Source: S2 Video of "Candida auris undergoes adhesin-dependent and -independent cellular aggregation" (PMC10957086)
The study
The authors grow strains of this fungal pathogen in different media or with antifungal drugs, examine whether and how the cells clump, and film fungal cells from different pre-growth conditions with human macrophages.

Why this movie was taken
It is the drug-vehicle (DMSO) control for yeast pre-grown with the antifungal micafungin. C. auris wild-type strain UACa20 (clade III) was grown for 24 h in RPMI-1640 with DMSO (0.0001% in the caption, 0.001% in the text), washed, and added at MOI 1:3 to macrophages derived from the human monocyte line THP-1, in CO2-independent medium. Single panel: differential interference contrast (grey) overlaid with red fluorescence. Red is propidium iodide, included to mark dead macrophages and dead yeast. Spinning disk microscope; stated as one image every 3 min for 2 h, though the file has 66 frames (about 50 distinct), so exact frame times are uncertain. No clock is printed. Scale bar 15 µm.

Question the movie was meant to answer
How do macrophages and yeast cells from this control culture behave and interact over time?

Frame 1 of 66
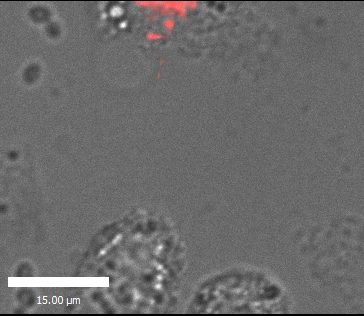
Human macrophages here share a dish with *Candida auris*, a budding yeast they would normally find by crawling and probing, bind through surface receptors and engulf by wrapping actin-driven membrane around it. In other work, macrophages sense fungal β-glucan through dectin-1, and the outer mannan of wild-type *C. auris* leaves very little glucan exposed (PMC8265655). Micafungin blocks glucan synthesis and so alters the wall; these vehicle-grown yeast show how the encounter goes without it, including whether the cells arrive singly or clumped.

At the start the yeast are dispersed: oval cells about 3 µm long lie alone or as a touching pair, probably mother and bud, and no large aggregate is in view. Most lie well away from macrophages, and the nearest, beside the scale bar, are still several micrometres from the rounded, granular macrophage there. That macrophage and its neighbour exclude propidium iodide, so their membranes are intact, and their interiors are packed with vesicles and granules. A very thinly spread cell at the opposite side of the field, recognisable by its dark bodies, also lacks the dye; a second faint, granular cell beyond the neighbour is flat or out of focus. The cell at the top edge carries strong, irregular propidium iodide signal, so dye has reached nucleic acid in a dead cell or its debris. That death predates filming and cannot be blamed on anything seen here.

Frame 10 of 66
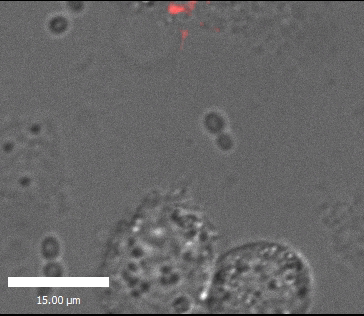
The macrophages are alive and probing, but no yeast is clearly engulfed in this interval. Once the shift of the whole field is discounted, the large macrophage stays roughly in place and pushes ragged, finger-like extensions from its free margin, most clearly just before this frame. These are probably actin-driven ruffles or filopodia. Its vesicles keep rearranging. The neighbour begins with a smooth outline, spreads into a broader, irregular shape until it meets the larger cell, then pulls back into a smooth dome, probably as protrusion gives way to cortical contraction. A faint propidium iodide speck at its margin came and went without filling the nucleus, so it does not indicate death.

A two-cell yeast, probably mother and bud, appears near the extensions, then tumbles about 10 µm away. *C. auris* lacks flagella, so fluid is probably carrying it, and the macrophage has not captured it. A yeast-sized round body low within the macrophage's outline could be inside or overlying. Propidium iodide at the dead cell shrinks largely because that cell is leaving view.

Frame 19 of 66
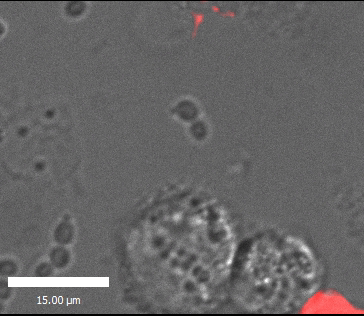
A second membrane-compromised cell or its debris now lies beside the smaller macrophage. Its broad propidium iodide signal enters from outside the field and advances more than the whole-field shift explains, so the dead material is moving, spreading or still taking up dye. Its membrane failure is not seen, so neither timing nor a fungal cause can be assigned.

Both vesicle-packed macrophages still exclude the dye. The smaller one draws in its outline and becomes more densely granular, opening a cleft at its neighbour's border, probably through cortical contraction, though a focus change could contribute. The larger one keeps ruffling at its free margin, yet no new yeast is clearly captured; the yeast-sized body inside its outline remains unresolved.

The free mother-bud pair rotates and drifts, still uncaptured. The left-hand yeast prove to be a swinging chain of at least three, suggesting daughters that stayed attached or loose adhesion, and a second small yeast group comes into view close to it. Small tips, each under 1 µm across, appear on one cell of the pair and one of the chain; they could be new buds, or underlying cells tilting into view.

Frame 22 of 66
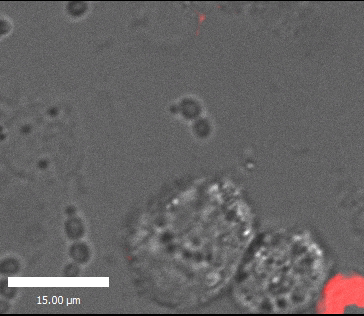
The yeast are probably budding while still uncaptured. The small tips noted earlier have become distinct round bodies about 1 µm across on one cell of the free pair and at the end of the chain. Each keeps its place on its mother through the interval, which favours new buds over underlying cells tilting into view, although focus may sharpen them. The chain straightens without coming apart, so its cells are firmly joined but flexibly hinged.

The larger macrophage advances its upper-right margin about 2 µm beyond the field shift, against the neighbour's border and away from the chain. Actin-driven protrusion probably drives this, with granules gathering behind that edge. No yeast is being engulfed there.

The dead material beside the smaller macrophage now shows a propidium iodide-free gap, so the stain forms a curved mass around it. Both macrophages still exclude the dye from their interiors; a faint speck at the larger one's margin is not nuclear staining.

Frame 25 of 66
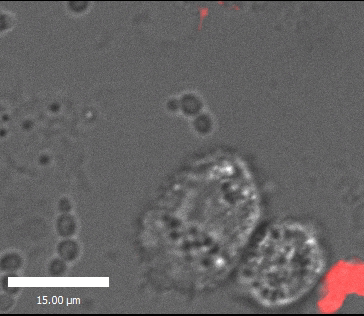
The larger macrophage is now moving its whole body toward the free, budding yeast pair. Beyond the field shift, its leading margin advances about 3 µm while its opposite margins draw in by 1 to 2 µm, so it is crawling rather than only ruffling. Actin polymerisation probably pushes the front and myosin contraction pulls up the rear. The gap to the pair falls from about 6 to 2 µm. The macrophage closes it, because the yeast barely move against the field. Sensing of soluble fungal products could steer it, but random crawling would look the same so far, and there is no contact yet.

The small tips enlarge and their centres move farther from their mothers, strengthening the case for budding. The chain swings away from the macrophage, still joined.

The smaller macrophage rounds further and gains a smooth, well-defined rim, consistent with cortical tension. It still excludes propidium iodide, although the dead material beside it shifts and remains close.

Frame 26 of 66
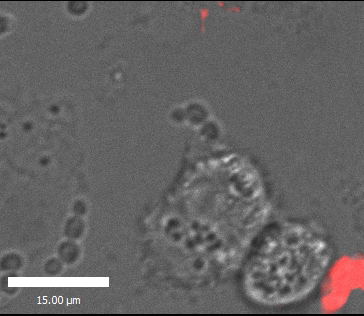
The larger macrophage has now probably made first contact with the free, budding yeast. A thin, nearly granule-free sheet of membrane extends from its leading edge to the nearest yeast cell, and the body behind it tapers toward that cell. This is probably an actin-rich lamella, which excludes organelles. The yeast group also moves about 1 µm toward the macrophage beyond the small field shift, so both sides closed the gap. The macrophage could be reeling it in through bound receptors, but the unattached chain swings a similar distance in the same interval, so fluid could account for the movement. No membrane wraps the yeast yet, and mother cells and bud stay joined.

Dark, round vesicles stand out more clearly in the macrophage's body, partly perhaps through focus, while its rear remains thinly spread. The smaller macrophage keeps its smooth rim and still excludes propidium iodide. The dead material shifts slightly with that cell's near margin, so it may be adhering to it or being pushed.

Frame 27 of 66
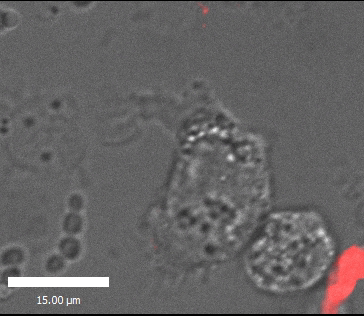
The larger macrophage surges over the spot where it had just met the budding yeast. Its granule-packed front advances about 4 µm beyond the field shift, and a thin, folded, granule-free sheet fans out ahead and about 10 µm sideways, toward the thinly spread cell. Branched actin polymerisation probably drives this sheet, which reaches well past the contact site and so is broader than a phagocytic cup around one cell. The body elongates behind it, and fine strands at the rear are probably retraction fibres still stuck to the dish.

The yeast group can no longer be recognised at that site. The macrophage may have covered or engulfed it, perhaps among the dark bodies crowding its front, but fluid or a push from the sheet could have carried it out of focus. A small body at the sheet's tip could be a bud or a membrane fold. Uptake is therefore possible, not shown.

The unattached chain stays joined. Both macrophages still exclude propidium iodide from their interiors.

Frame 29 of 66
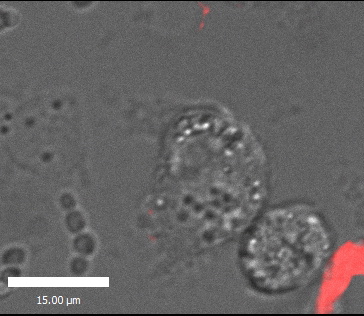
The larger macrophage pulls back its exploratory sheet and rounds up, and no yeast is left exposed where the sheet had been. The foremost tip retreats by a few micrometres, the sideways fan fades to faint traces, and a smooth, narrow rim now curves around the granule-packed front. Protrusive actin is probably giving way to contraction, as happens when a phagocytic cup closes or a ruffle simply collapses. The missing yeast make uptake more plausible, but fluid could still have carried them off. The smooth round region behind the front granules could be a phagosome or the nucleus.

The smaller macrophage shifts about 1 µm toward its neighbour and becomes more domed, with granules redistributed. The dead material follows it rather than being left behind, which favours adhesion over pushing by the macrophage. Both macrophages still exclude propidium iodide from their interiors.

The chain is now clearly four cells, because its end bud has grown to about 2 µm across while still attached. This confirms budding and shows that at least this link is mother to daughter. The chain swings its free end about 3 µm without breaking and remains uncaptured.

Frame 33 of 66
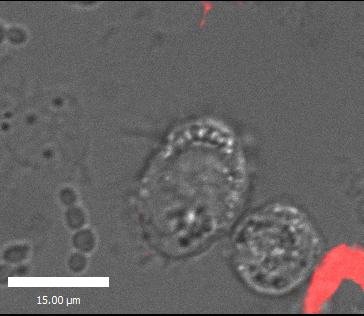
The larger macrophage gives up its crawling shape and rounds up. Its front withdraws about 2 µm beyond the field shift and its neighbour-side margin draws in by 2–3 µm, while the thin, ragged rear gathers into a smooth oval edge. Actomyosin contraction and loss of adhesion are probably responsible. A fine strand left beyond its front is probably a retraction fibre. Granules now form a crescent cap and dark vesicles cluster at the opposite end, with a broad smooth region between. That region looks too large for a phagosome around one yeast, which favours the nucleus. No yeast is recognisable inside, so uptake remains unproven.

The smaller macrophage and the dead material beside it both shift 1–2 µm toward the rounding cell, perhaps pulled by it, although the smaller macrophage could be moving itself. Faint propidium iodide specks stay at the margins, and both interiors exclude the dye.

The four-cell chain swings briefly and returns, intact and uncaptured. The second yeast group lies on the chain's far side from the macrophages, and small tips emerging from its cells are probably buds. Another yeast pair comes further into view far from both macrophages.

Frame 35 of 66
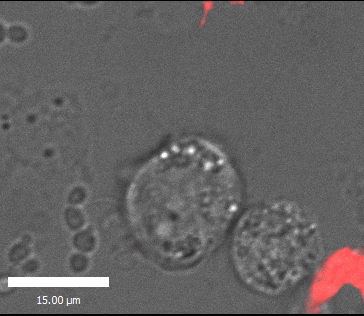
The larger macrophage shifts its body away from its former front and toward the side facing the four-cell chain. The old front withdraws another 2–3 µm while the chain-side and rear margins push out about 2 µm, making the cell rounder with a smooth rim. The whole field barely shifts, so contractile rounding is giving way to repolarisation. Faint, curved folds now lie between this cell and the chain, probably a thin actin-rich sheet probing toward it. The chain's free end swings about 1.5 µm toward the macrophage, but fluid could do that; contact is not clear and nothing is wrapped.

Inside, the granule cap breaks into a few prominent granules and the dark vesicles move rearward, keeping the smooth, probably nuclear, region between them. A pale body about 2 µm across beside the vesicles could be a vacuole or phagosome, so uptake remains unproven.

The smaller macrophage loses its smooth rim, through flattening or focus. The dead material edges slightly away from it, weakening the case for firm adhesion. Both interiors still exclude propidium iodide.

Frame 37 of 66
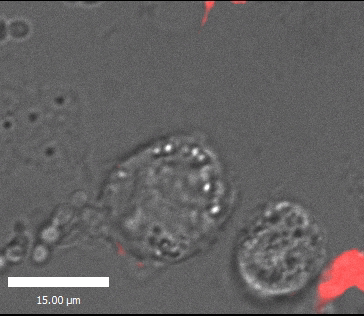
The larger macrophage has turned its probing into crawling and now touches and moves the four-cell chain. Its chain-side margin advances about 3–4 µm while the opposite side withdraws by about 2 µm, far more than the field shift, which supports the earlier reading of repolarisation. A narrow, folded, granule-poor protrusion reaches the chain, probably driven by branched actin. The chain pivots about its end nearest the thinly spread cell, and its other end swings roughly 6 µm away from the macrophage to lie beside the second yeast group. The two outer chain cells also change from dark to bright, so they have probably been tilted or lifted out of the plane, because dark cells remain in the second group. Pushing or holding by the protrusion is the likelier cause, though fluid could contribute. The chain's middle is partly obscured by membrane folds, but the cells seem to remain joined, and no engulfment is evident.

The two macrophages separate, mainly because the larger one leaves. The smaller regains a smooth rim with an indented upper margin, probably through uneven cortical contraction, although focus also changes. Faint propidium iodide specks appear at the larger cell's margin, but both interiors still exclude the dye.

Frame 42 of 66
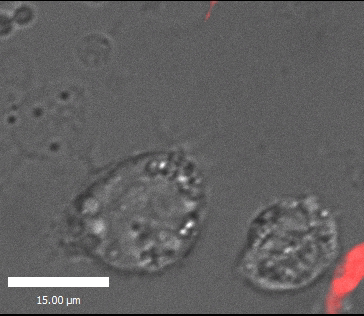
The larger macrophage has very probably engulfed the four-cell chain, and the second yeast group disappears in the same sweep. From its contact point it spreads a broad, folded sheet over both: first a ring-shaped yeast shows within the sheet and others beneath its edge, then only one bright yeast-like body remains distinct near the sheet's far edge. It then draws the sheet back to a small ruffled remnant, and no yeast is left exposed where either group lay. The trailing margin follows by about 5 µm beyond the field shift. Actin assembly probably extends the sheet, with myosin then helping pull it in.

Two smooth bodies about 2 µm across now lie just inside this front. One continues a pale body present before the chain disappeared, so it may be a vacuole or earlier cargo. The other is new, and its size and bright contrast match the tilted chain cells, as expected for a yeast in a phagosome. Fluid could still have carried some cells away.

The smaller macrophage stays put and becomes angular, its smooth rim giving way to small protrusions. The dead material narrows and moves away, weakening the case for adhesion. Both macrophages still exclude propidium iodide, so uptake has not yet ruptured the host membrane.

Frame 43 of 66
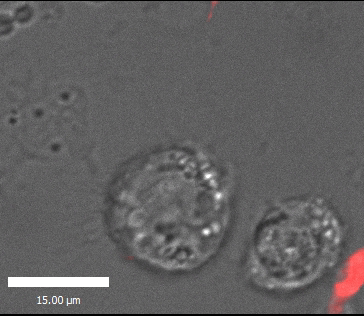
The larger macrophage has stopped pursuing the chain and pulled back toward its neighbour, probably by contracting its former front and releasing adhesions there. Its chain-side margin withdraws about 5–6 µm while the opposite side advances 4–5 µm, although the field barely shifts, so the whole body has moved about 5 µm within one imaging interval. Faint traces left behind are probably retraction fibres or membrane remnants.

No yeast is exposed at the vacated site. Pale, rounded bodies travel back with the cell, and two on the former front side now have ring-like outlines close in size to the smaller free yeast cells. One has a dark centre and bright rim, as free yeast do, so it may be a phagosome holding a yeast, although a vacuole could look similar. This strengthens the case for uptake without identifying the cargo. A faint, out-of-focus round body near the thinly spread cell also vanishes, a reminder that yeast could leave by drifting.

The smaller macrophage becomes rounder, with bright granules gathered on its far side, and the gap between the two roughly halves. A faint propidium iodide speck touches the larger cell's margin, but both interiors still exclude the dye.

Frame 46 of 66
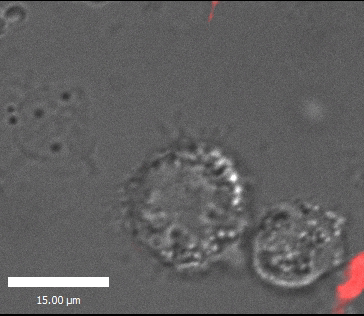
The larger macrophage keeps crawling away from the chain's former site and reaches its neighbour. Its body moves about 3 µm while the thinly spread cell stays put, so this is true migration, mostly late in the interval. Fine strands trail from its old chain-side margin, probably retraction fibres left as adhesions release; spikes elsewhere could also be filopodia. At the meeting edge a thin, granule-free web of membrane spans the remaining gap, probably an actin-rich lamella, while bright granules line up along that side.

The two ring-like bodies first move with the cell, then become indistinct as the macrophage rounds and its granules crowd the rim. Focus probably contributes, so their fading is not evidence of digestion or expulsion, and the cargo remains unidentified.

The smaller macrophage keeps a smooth rim below but develops a granule-poor lobe toward the dead material, narrowing that gap. No free yeast is being captured: the distant pair drifts toward leaving view, and a blurred round body, possibly a floating yeast, appears well above the cells. Both interiors still exclude propidium iodide.

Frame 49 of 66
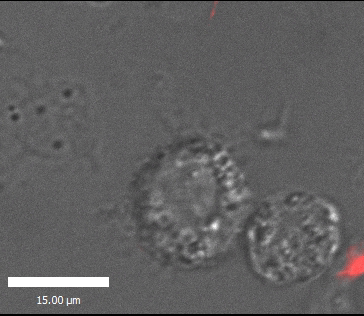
The larger macrophage stops migrating and settles against its neighbour. Its outline shifts by only about 1 µm beyond the field drift, mainly as the trailing side draws in, and fine strands left there are probably retraction fibres. The granule-free web between the cells disappears. Granules gather in a broad band on the side facing the neighbour, leaving a larger, better-defined smooth region in the centre, which strengthens the case for the nucleus. Small ring-like bodies lie among the vesicles below it, but they cannot be matched to the earlier cargo, so uptake remains unproven.

The smaller macrophage retracts its lobe toward the dead material and rounds up, shifting about 1 µm toward the larger cell, probably through cortical contraction. The propidium iodide-stained mass shrinks in view and the gap widens, so that lobe led to no lasting engagement. Both interiors still exclude the dye.

The distant yeast pair drifts out of view uncaptured. A short, bent body appears above the macrophages; it could be debris or a drifting cell.

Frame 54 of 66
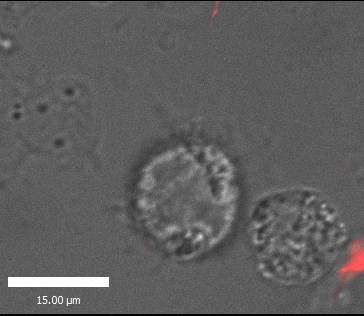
The larger macrophage rounds up further and separates from its neighbour, so their meeting led to no lasting adhesion. Its neighbour-facing margin withdraws nearly 2 µm and its lower margin about 1 µm, while the field shifts far less; actomyosin contraction is probably tightening the cortex. Small ruffles or spikes persist at the upper margin, and fine strands still anchor the opposite side.

Granules and vesicles now form a rim around a broad smooth centre, probably the nucleus, although a taller cell and changed focus could exaggerate this clearing. Dark vesicles pack the lower end, and a pale body about 2 µm across lies in the rim; it could be a vacuole or phagosome, so uptake remains unproven.

The smaller macrophage expands about 1 µm toward the propidium iodide-stained mass, nearly closing that gap, and its granules spread evenly. Neither interior takes up dye, so the rounding has not involved membrane rupture. The bent body tumbles past and disappears uncaptured; its angular shape favours debris over yeast.

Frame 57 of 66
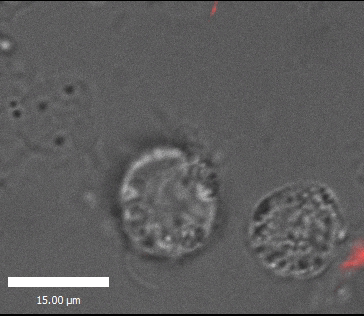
The larger macrophage starts moving again, leaving its neighbour and heading back toward the side where the chain was lost. Its neighbour-facing margin withdraws about 3 µm and its opposite margin advances about 2.5 µm while the thinly spread cell barely shifts, so this is translocation rather than more rounding. The gap between the macrophages widens from about 2 to 5 µm. The strands still anchored on the advancing side may give it traction, with myosin pulling the body along. A smooth, bright, granule-poor rim now lines the leading side, and faint membrane folds lie above it.

No yeast is clearly being pursued. A small blurred body ahead of the front could be a yeast, or membrane on an adhesion strand. The dark vesicles spread along the lower rim and the central clearing loses definition, partly perhaps through focus, so any cargo stays unidentified.

The smaller macrophage shifts less than 1 µm and forms a knob about 1 µm across facing the dead material, probably a small bleb or protrusion. Both interiors still exclude propidium iodide.

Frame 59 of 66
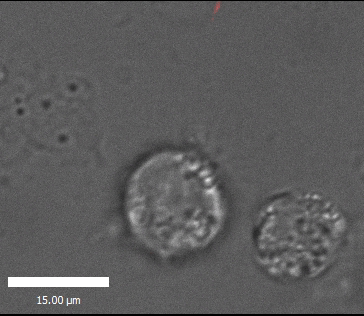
The larger macrophage stalls instead of continuing toward the chain's former site. Once the field shift is removed, its body eases back toward its neighbour by less than 1 µm, so the last displacement was a short excursion, with no sign of sustained pursuit. The bright leading rim thins as protrusion there probably subsides. A small point forms at its lower margin, perhaps where a remaining adhesion holds the membrane while the cortex rounds. Granules line up on the neighbour-facing side, leaving the centre smoother. The blurred body ahead of the old front is no longer visible, but no engulfment is seen.

The smaller macrophage rounds up, its upper margin withdrawing 1–2 µm, probably through cortical contraction. Its knob persists at first, then disappears as a distinct projection. The propidium iodide-stained mass dims while still in view and then disappears; it could have moved sideways or out of focus, so this says nothing firm about attachment. A speck briefly touches the larger cell's lower margin, but both interiors remain dye-free.

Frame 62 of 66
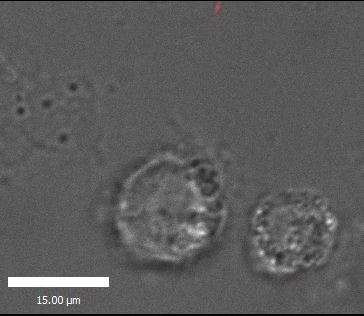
The larger macrophage respreads and sorts its organelles, without travelling. Its margin toward the chain's former site advances about 1.5 µm and its lower margin nearly 1 µm, while the neighbour-facing side barely moves and the thinly spread cell stays put. The lower point becomes a broader edge and ruffles persist above, consistent with cortical relaxation and renewed actin protrusion.

A lobe about 5 µm wide forms on its upper, neighbour-facing shoulder and fills with dark, round compartments, some about 2 µm across. A newly formed bleb usually lacks organelles, so this is more likely cytoplasm crowded with vacuoles or phagosomes, although focus may sharpen them. A faint yeast-sized ring also lies near the opposite margin. Either could hold fungal cargo, but no recognisable yeast or budding pair proves it.

The smaller macrophage withdraws its far margin by about 1 µm, briefly leaving a pointed tip, probably a retracting adhesion. Propidium iodide specks flicker at the cells' edges, but both interiors remain dye-free, so both membranes appear intact.

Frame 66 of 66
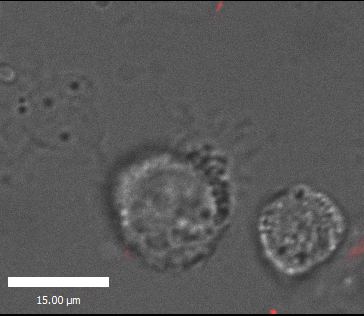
The larger macrophage polarises its organelles toward one side without moving off. The dark, round compartments that filled its shoulder lobe now spread into a curved band about 10 µm long down the neighbour-facing side, and faint folds fan out a few micrometres beyond the lobe, probably thin actin-rich ruffles. These compartments could be macropinosomes formed by ruffling, endolysosomes or lipid droplets; most look too small to hold whole yeast. The lower margin spreads about 1 µm.

The smaller macrophage regains a smooth, rounded rim and shifts nearly 1 µm away from its neighbour, while a dim trace of the propidium iodide-stained mass reappears close to it. A curved propidium iodide speck now persists at the larger cell's lower margin, so dead material may be stuck there, but both interiors stay dye-free.

A yeast-sized oval near the thinly spread cell sharpens, probably an uncaptured yeast. Filming ends with both macrophages active and apparently intact. Only small yeast groups were seen, with no large aggregate, and the two groups the larger macrophage swept over last have not reappeared in the open, so uptake is very likely although its cargo was never identified.

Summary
Macrophages clear yeast by moving actin-driven membrane to them, binding and engulfing them. Only 50 of the 66 frames are distinct, so times are given first for a 2 h recording and then for strict 3 min steps. At the start the yeast were single cells and small groups, and they kept budding: the bud on a free pair grew from about 0.7 to 1.9 µm across between frames 19 and 26, and a similar tip on a chain grew to about 2.4 µm by frame 35, making it a four-cell chain. The larger macrophage crawled about 3 µm toward the pair and probably touched it at frame 26 (46 or 57 min). It covered the site at frame 27 and withdrew its sheet by frame 29, leaving no yeast exposed. It then repolarised, and at frame 37 (66 or 81 min) it reached the chain, which pivoted. It spread a folded sheet over the chain and over a second small group beside it; by frames 41–42 (73–76 or 90–93 min) neither was exposed. It retreated about 5 µm in the next interval, met its neighbour near frame 46 (83 or 102 min) and later separated. The smaller macrophage changed shape but hardly travelled. Both kept propidium iodide out; the stained cells or debris were already dead when first seen.

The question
The movie answers the question partly. The yeast from this control culture stay dispersed in pairs and short chains or groups, with no large aggregate in view, and they keep budding. One macrophage twice approaches yeast and covers their site (frames 25–29 and 35–42), after which they are no longer seen. Uptake of the pair is probable, and uptake of the chain and its neighbouring group very likely: two adjacent groups vanish under one sheet, and a new body with the size and contrast of a tilted chain cell then appears inside the front. In the study's movie of yeast grown in plain RPMI, whose caption reports engulfment, a small group disappears under a similar sheet and is then just as hard to recognise inside. Yeast inside therefore need not look like free yeast. It is still not proven, because free yeast drift and vacuoles can look alike. In the study's movie of micafungin-grown yeast, by contrast, large clusters remain outside the macrophages. Neither macrophage shows membrane failure through frame 66. Only two can be followed, so uptake rates and typical behaviour remain open.

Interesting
1. The chain swings repeatedly without breaking (frames 19–35). Its end cell grew in place from a bud, so at least one link is mother to daughter; the origin of the older links is unseen. In other work, *C. auris* clumps held by adhesins fall apart with protease, whereas those from failed separation do not (PMC10035925). The same treatment, with septum staining, would separate these here.

2. The macrophage's sheets reach far beyond the yeast they meet, and the cell then quickly turns back (frames 27–29 and 37–43). The chain is hidden within three imaging intervals of contact, 7–9 min, similar to the 6.7 min average for *C. albicans* in mouse macrophages (PMC3305454). In that study macrophages moved randomly, then homed in. Here the cell may sweep up loosely held yeast by ruffling, with capture ending the pursuit, but random polarity switching could look the same. My confidence is low. Imaging F-actin with wall-labelled yeast, and comparing motility without yeast, would test it.

3. In the thinly spread cell, dark bodies about 1 µm across barely move relative to each other: two stay 7.7–8.1 µm apart through the movie and a third stays 4.6–4.9 µm from one of them from frame 10, both distances shrinking by only 4–5%. Free vesicles should wander, so these may be nucleoli in a flat nucleus, or inclusions in an inert remnant. The cell does not stain with propidium iodide, so a remnant would have to lack accessible nucleic acid. The stability is clear, the identity a guess. A live DNA dye and a nucleolar marker would decide.

